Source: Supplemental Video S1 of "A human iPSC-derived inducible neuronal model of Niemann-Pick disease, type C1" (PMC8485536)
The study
The authors disrupt NPC1, a gene for cholesterol export from late endosomes/lysosomes, by CRISPR in human iPSCs (WTC11 background) that become glutamatergic neurons (i3Neurons) when doxycycline induces neurogenin-2. They compare the mutant neurons with the isogenic control.

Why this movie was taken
It belongs to the axonal transport tests. Neurons grow in a microdevice whose axons extend through parallel grooves (5 µm wide, 450 µm long). LysoTracker Red marks acidic vesicles, including lysosomes; it is shown in inverted grayscale, so signal is dark. Four columns, left to right: NPC1+/+, NPC1+/+ CD, NPC1-/-, NPC1-/- CD (CD = 100 µM 2-hydroxypropyl-β-cyclodextrin, HPβCD). Top: grooves with axons. Middle: a narrow strip taken from the top view (arrow). Bottom: kymograph, soma left, distal axon right, time running down (5 min); vertical lines are static vesicles, sloping lines moving ones. Spinning-disk confocal, 100 µm axon segments, one frame per 0.2 s for 5 min; the movie's playback rate is not stated. No clock or scale bar is visible.

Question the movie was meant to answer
How do acidic vesicles move along the axons in each genotype, with and without HPβCD?

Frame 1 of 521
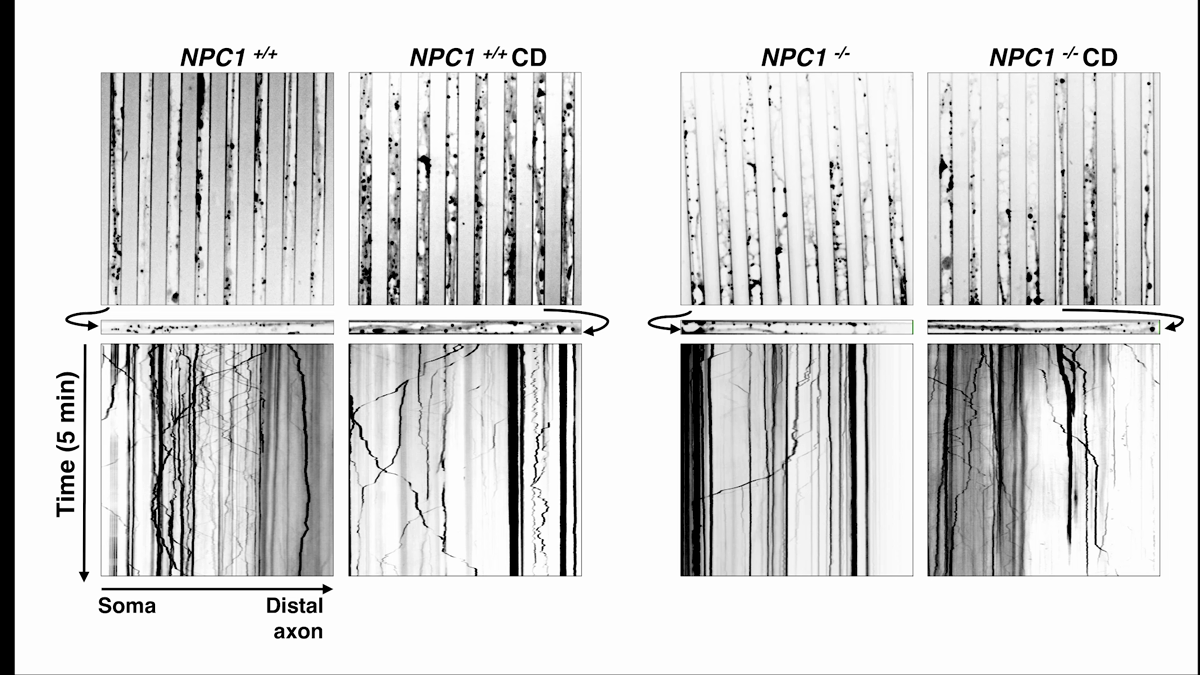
Bundles of human glutamatergic axons fill the grooves, carrying acidic late endosomes and lysosomes between soma and distal axon. V-ATPase acidifies these organelles, so they trap LysoTracker and appear as dark puncta. Axonal microtubules point their plus ends distally, so kinesins generally drive outward movement and dynein drives return toward the soma, where much lysosomal maturation and degradation occurs. NPC1 normally exports cholesterol from the organelle's lumen. Without it cholesterol accumulates, and work in other cells suggests that this disturbs motor recruitment. HPβCD can mobilise the trapped cholesterol, so the experiment asks whether losing NPC1 stalls traffic and whether the drug restores it.

One frame cannot show motion, but the kymographs already summarise all five minutes. Control axons carry a mixed population: parked vesicles beside many that run both ways, pause or reverse. Treated controls also show long runs, including one vesicle heading somaward and another moving distally. In the mutant strip nearly all traces are vertical, yet one vesicle makes a long run toward the soma, so its microtubule track and motors can still work. The treated mutant has more wandering and distally directed traces, suggesting partial recovery. Each kymograph samples one strip, and vesicle density and background vary between grooves, so this comparison is only illustrative.

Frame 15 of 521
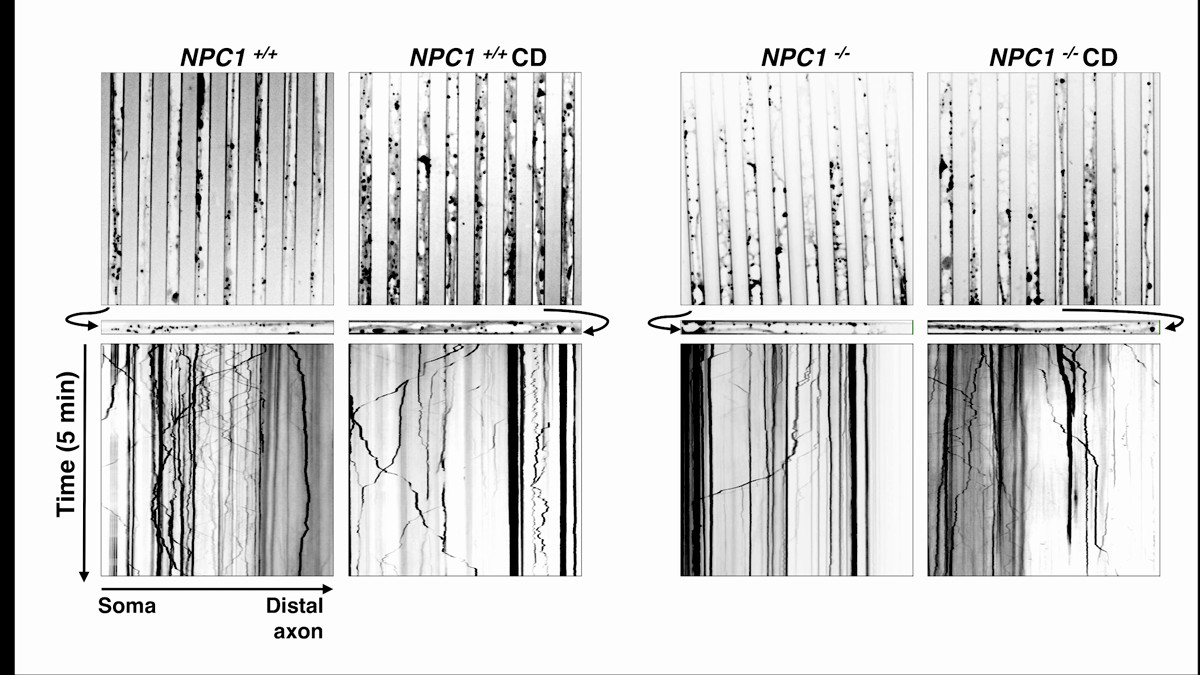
The acidic vesicles show no movement in any of the four conditions because the recording has not begun to advance: the opening image is still held. This stillness therefore says nothing about motors, genotype or HPβCD. The starting arrangement is still informative. Large puncta and clusters sit among smaller vesicles along the axons of both genotypes, so healthy axons also hold dense acidic cargo, perhaps tethered, lacking engaged motors or held between opposing ones.

The mutant kymograph refines the earlier note: its one long-range vesicle first shifts somaward in short, hesitant steps, then runs toward the soma at very roughly 1 µm/s, a speed typical of dynein. That vesicle's motor can therefore work at normal speed, so the loss of NPC1 may chiefly reduce how often vesicles start or sustain runs. One trace cannot establish this.

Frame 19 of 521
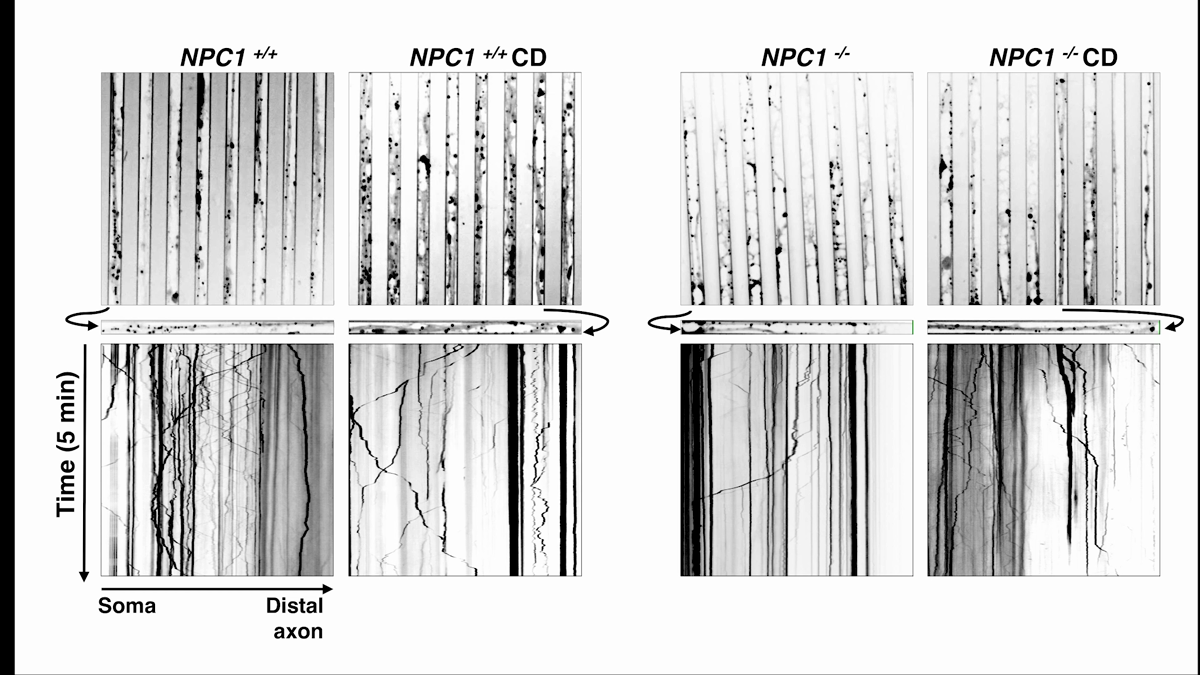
Axonal motors are already carrying small acidic vesicles as the recording starts. Matched to the kymographs, this step covers roughly the first 11 s. In the treated control strip, two vesicles run toward the soma, one by roughly 10 µm and the other by 5–6 µm, near 0.5–1 µm/s and consistent with dynein. In the untreated mutant, a small vesicle near the soma also moves somaward, by about 6 µm. An acidic organelle lacking NPC1 can thus be driven at an ordinary speed, although its larger neighbours hold their places. In the treated mutant, a small vesicle in the distal part shifts outward by a few micrometres.

Motion need not mean transport. Between two parked structures in the distal part of the treated control segment, one vesicle zigzags with little net progress in the kymograph. Kinesin and dynein may be alternating on it, or it may be jostling within a tether or a crowded stretch of axon. Judging any HPβCD rescue thus requires sustained, directed runs, because wandering alone would not deliver lysosomes to the soma.

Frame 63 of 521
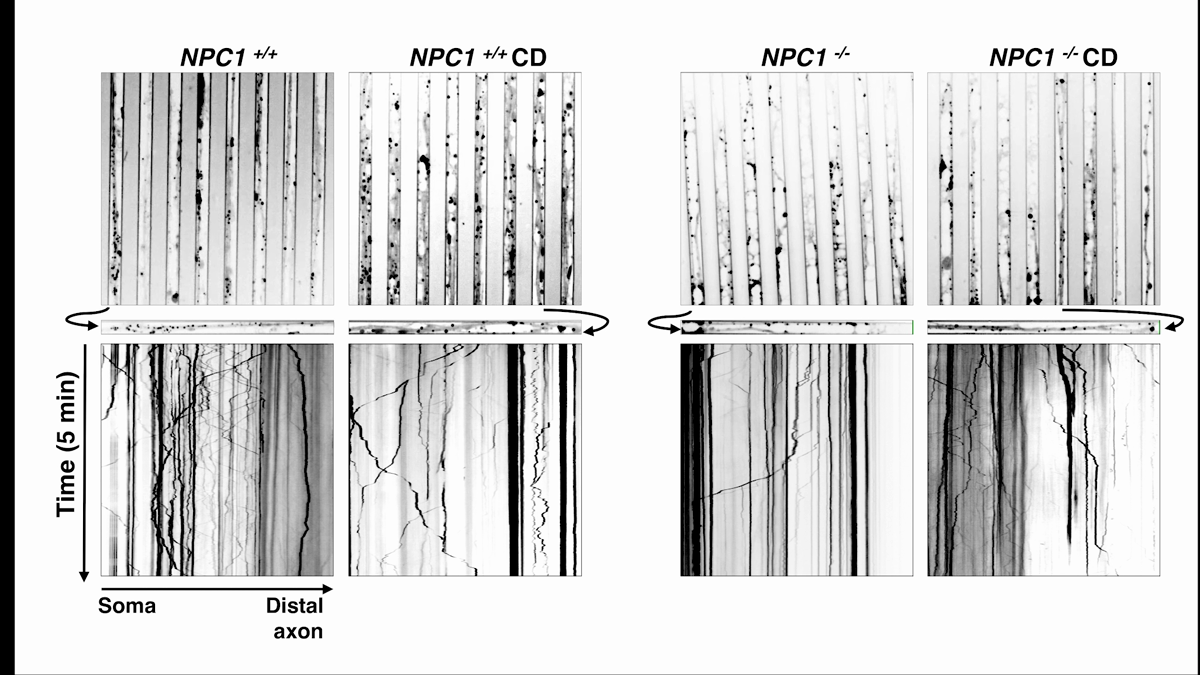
In untreated control axons, dynein carries one acidic vesicle about 24 µm toward the soma at roughly 0.8 µm/s, while another enters from the somal end and travels distally through the same groove. Opposite runs side by side argue against flow or drift and suggest that each vesicle's own motors and adaptors set its direction, although the groove may hold several axons. This interval covers roughly 11–40 s.

In the treated control, the leading somaward vesicle pauses for about 15 s and a second follows it toward the soma. The large clusters stay parked in both controls.

The untreated mutant's later long-range vesicle takes only short somaward steps of about 3 µm in total, with small backward shifts, as if its motors engage briefly and release. In the treated mutant, a punctum separates from a dense parked one and moves about 5 µm distally, and a smaller vesicle ahead also steps outward. HPβCD-treated mutant vesicles can therefore move, but these short steps do not show rescue.

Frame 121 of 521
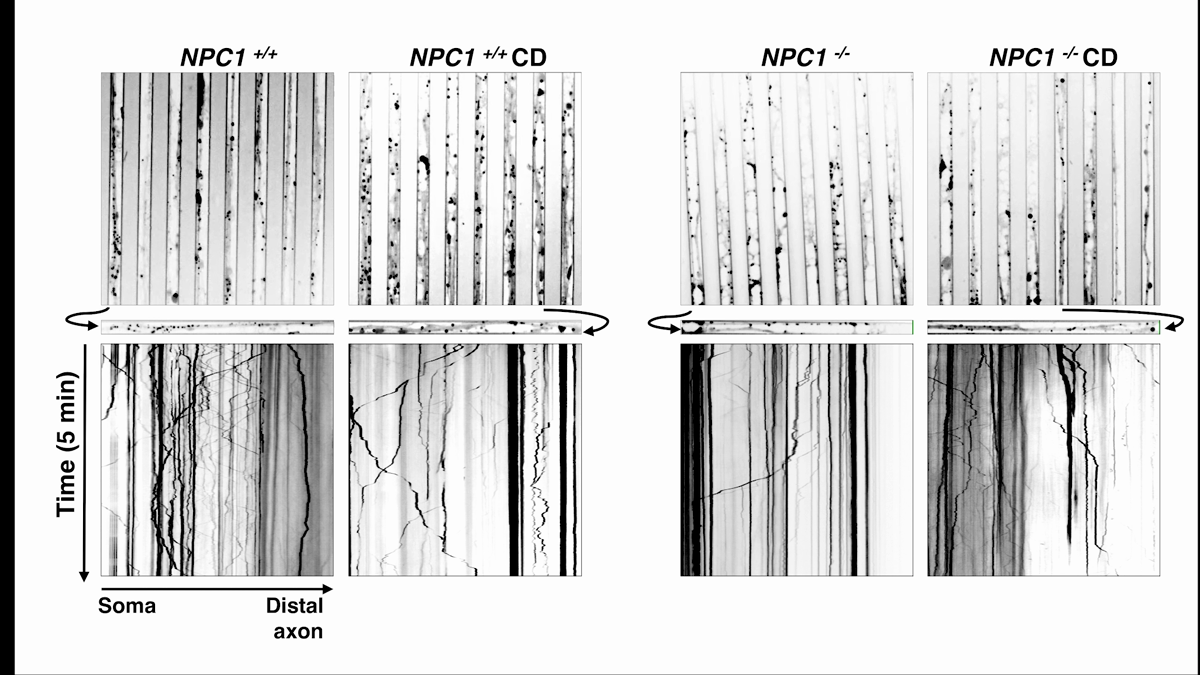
Dynein takes the leading treated-control vesicle almost to the somal end of the segment: over roughly 40–80 s it covers close to 30 µm at about 0.7 µm/s in several legs. In the untreated control, vesicles in two neighbouring grooves run distally past parked clusters, consistent with kinesin, so parked cargo does not close healthy axons to traffic.

The untreated mutant's later long-range vesicle makes a few more somaward steps, about 3 µm in total, and then stops. Almost all vesicles in the other mutant grooves hold still.

The treated mutant is livelier. One vesicle enters from the soma and runs about 18 µm outward at roughly 0.6 µm/s, and in another groove one runs about 16 µm toward the soma. Both directions are therefore possible in the presence of HPβCD. The dense vesicle finishes a slow distal creep of about 3 µm and parks, while a fainter neighbour steps distally. Large cargo can move too, which weakens the idea that size alone explains mutant stalling.

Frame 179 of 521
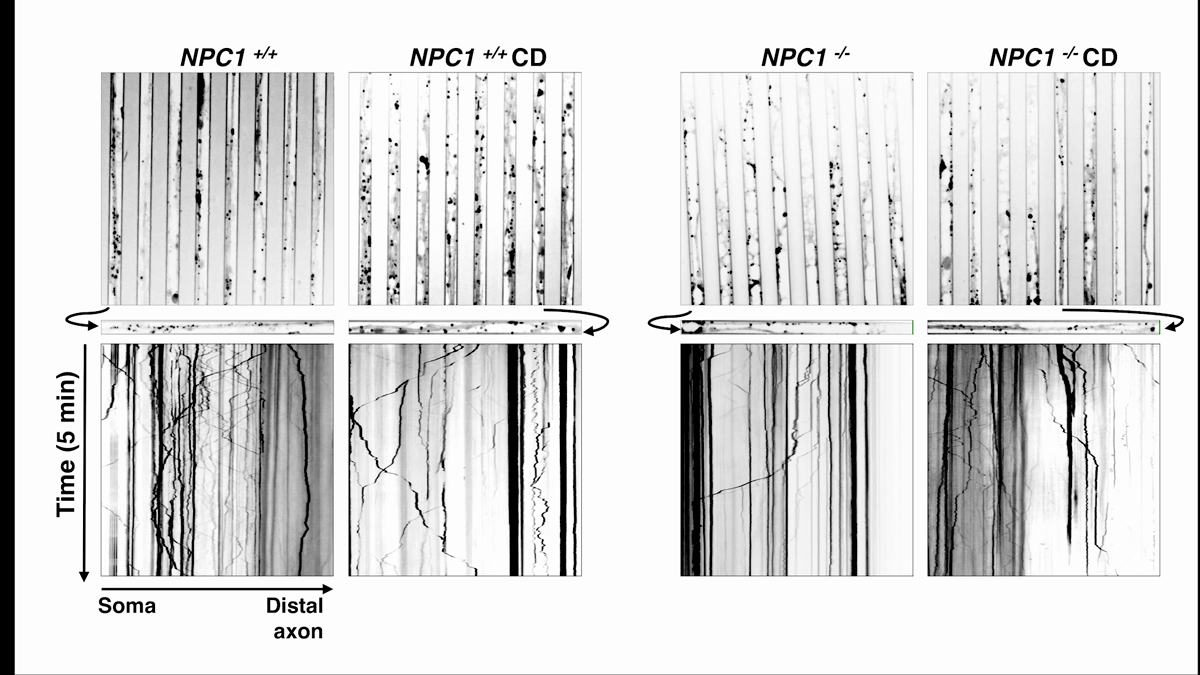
In the treated control, the somaward vesicle reaches the somal end of the segment, and a dense vesicle then sets off distally from the same place. It may be the same organelle switching from dynein to kinesin, or another coming from nearer the soma. By the end of this interval, roughly 80–119 s, it has advanced about 5 µm. In the untreated control, several vesicles keep travelling distally, one by about 15 µm, so outward kinesin transport dominates the busiest groove.

The untreated mutant's later long-range vesicle stays within about 2 µm of its parking place. A fainter vesicle steps about 6 µm somaward toward it near the end of the interval. The two may touch or merely overlap within the bundle.

In the treated mutant, the fainter vesicle advances about 10 µm distally at roughly 0.26 µm/s, in short steps, and draws level with the parked dense puncta. Its average is well below typical kinesin speed, so frequent pauses or brief motor engagement probably limit it. HPβCD may permit movement here without restoring fast sustained runs.

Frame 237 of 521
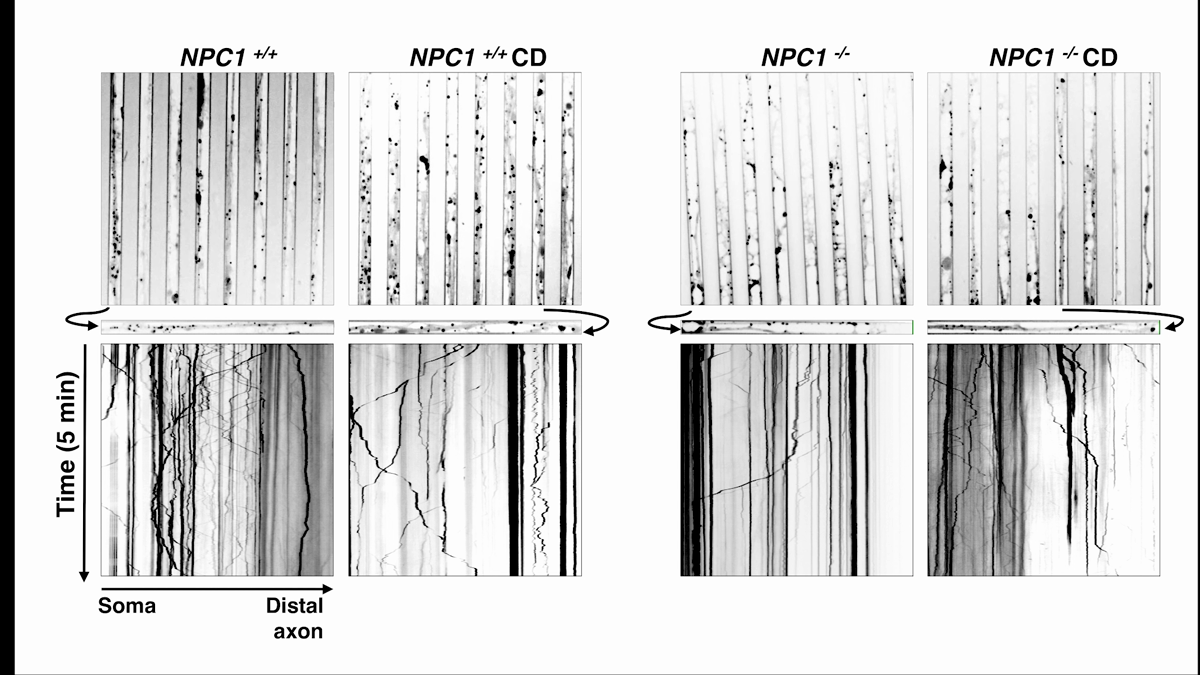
The untreated mutant's hesitant vesicle begins to leave its parking place. Over roughly 119–158 s it first lingers, then from about 135 s shifts some 4–5 µm toward the soma. This follows the approach of the fainter vesicle, so contact or fusion could have brought extra dynein, but the order alone does not show it. Another small vesicle nearby also steps somaward. Almost everything else in the mutant grooves stays parked.

In the treated mutant, the fainter, distally stepping vesicle passes the lines of the dense parked puncta and goes on about 9–10 µm at a few tenths of a µm/s. If they share an axon, the parked cargo does not block the way, favouring a local fault in motor engagement or tethering over a plugged track; they could equally lie in neighbouring axons. In another treated-mutant groove, a faint vesicle is running steadily toward the soma, consistent with dynein.

In the treated control, the distally stepping vesicle and a somaward creeper converge, each probably driven by its own motors. Untreated control vesicles continue long distal runs.

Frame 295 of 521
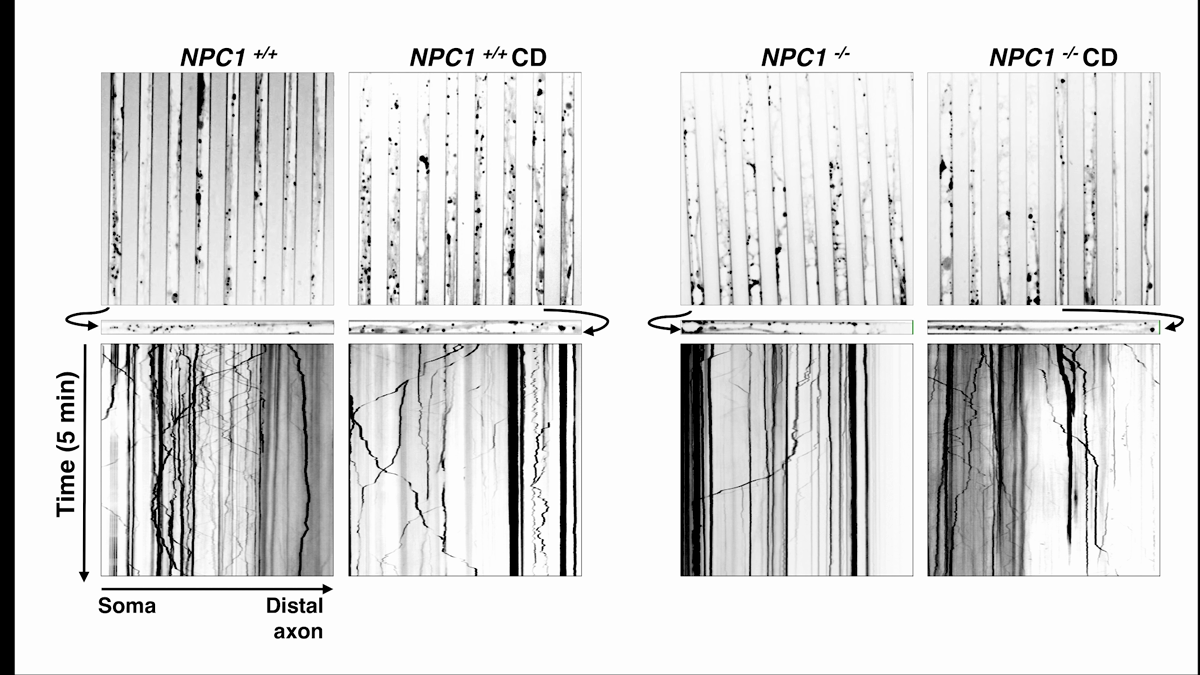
The untreated mutant's one long-range vesicle makes its fast run, which shows that an acidic organelle lacking NPC1 can still use dynein well. Over roughly 158–198 s it covers about 35 µm toward the soma, with its fastest stretch near 1.1 µm/s, and can be followed moving along the groove. It passes several parked puncta with little hesitation and approaches the dense cluster near the somal end. The crossing argues against a blocked track, unless the parked vesicles lie in neighbouring axons. Infrequent motor engagement or release from tethers is the better guess for the stalling.

In the treated control, the two converging vesicles cross early in the interval. Traces continue on both sides, one distally by more than 10 µm and one somaward by about 10 µm, so they most likely passed each other.

The treated mutant's distal stepper has parked just beyond the dense puncta. Elsewhere a faint treated-mutant vesicle continues somaward at about 0.6 µm/s, so HPβCD-treated mutant axons do carry sustained inward traffic, at least occasionally.

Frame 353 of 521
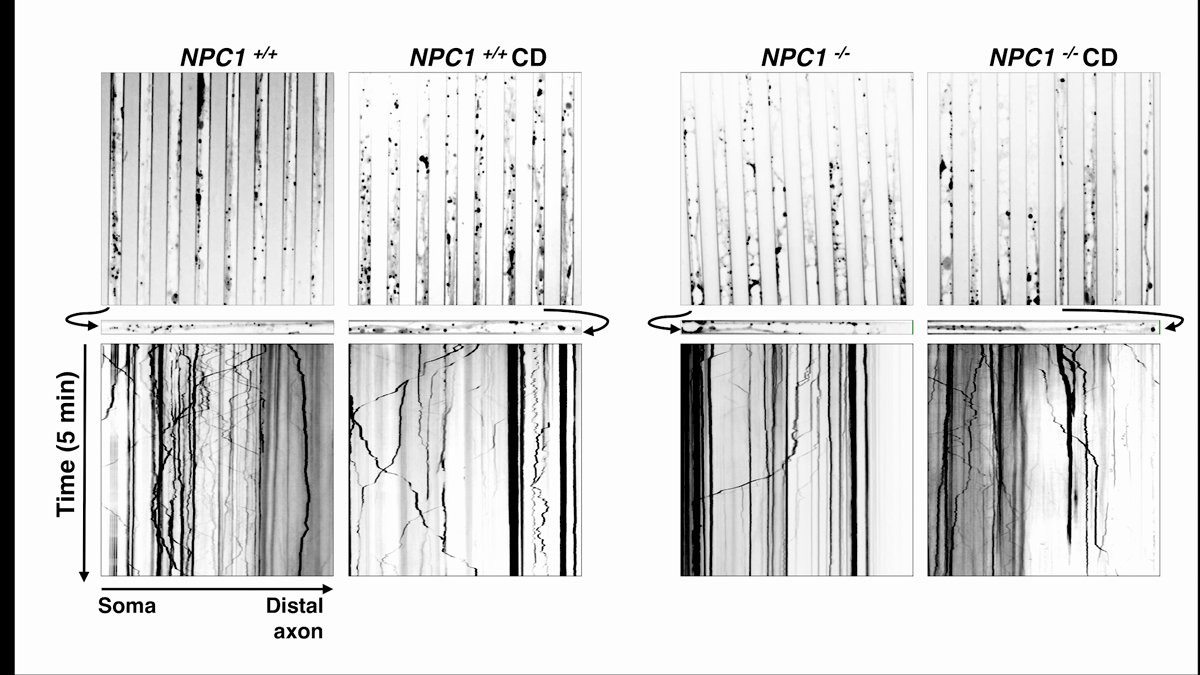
With its long run finished, the untreated mutant axon returns to almost complete arrest. The vesicle has reached the dense acidic cluster near the somal end and can no longer be told apart from it, so it may have stopped, fused or continued out of sight. Over roughly 198–237 s no neighbour takes its place. One dynein-driven run therefore did not signal a general restart, which fits rare, vesicle-by-vesicle motor engagement or release from tethers.

Healthy traffic continues. In an untreated control groove, a faint vesicle runs somaward by more than 50 µm at very roughly 1.6 µm/s while others leave through the distal end. The treated control's dense distal vesicle advances only about 4 µm, pausing for part of the time, although in another groove a vesicle runs to the soma. Pauses thus limit healthy cargo too.

In the treated mutant, the distal stepper and the dense puncta stay parked, while the faint inward vesicle in another groove continues by about 30 µm toward the soma. Mobility under HPβCD is therefore uneven between axons.

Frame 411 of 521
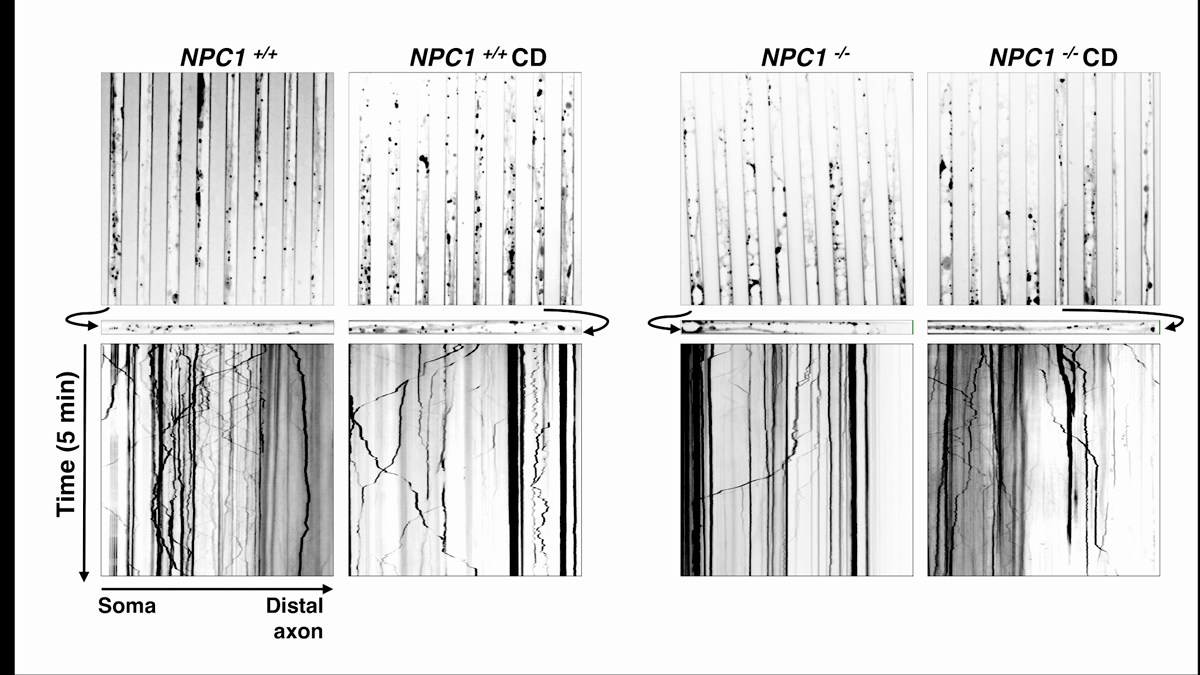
A parked acidic vesicle in the treated mutant starts to move again: after about 100 s at rest, the distal stepper leaves its place near 258 s and advances about 5 µm outward. The interval covers roughly 237–276 s. Kinesin probably re-engaged or a tether let go, so a stall here is a pause and not a permanent arrest. Nearer the soma in the same groove, one vesicle moves about 12 µm somaward and another about 10 µm distally, each at under 1 µm/s. The dense parked puncta remain strongly labelled in the moving view even as the kymograph's broad trace thins, so that thinning does not report loss of acidity; the sampled line may have missed them.

The untreated mutant stays almost completely arrested.

In the untreated control, a solitary vesicle far out that had drifted distally earlier bends back toward the soma by about 3 µm, which suggests a shift in the balance between kinesin and dynein, although a stretching tether could do the same. The treated control's dense vesicle advances about 8 µm, then pauses before stepping on.

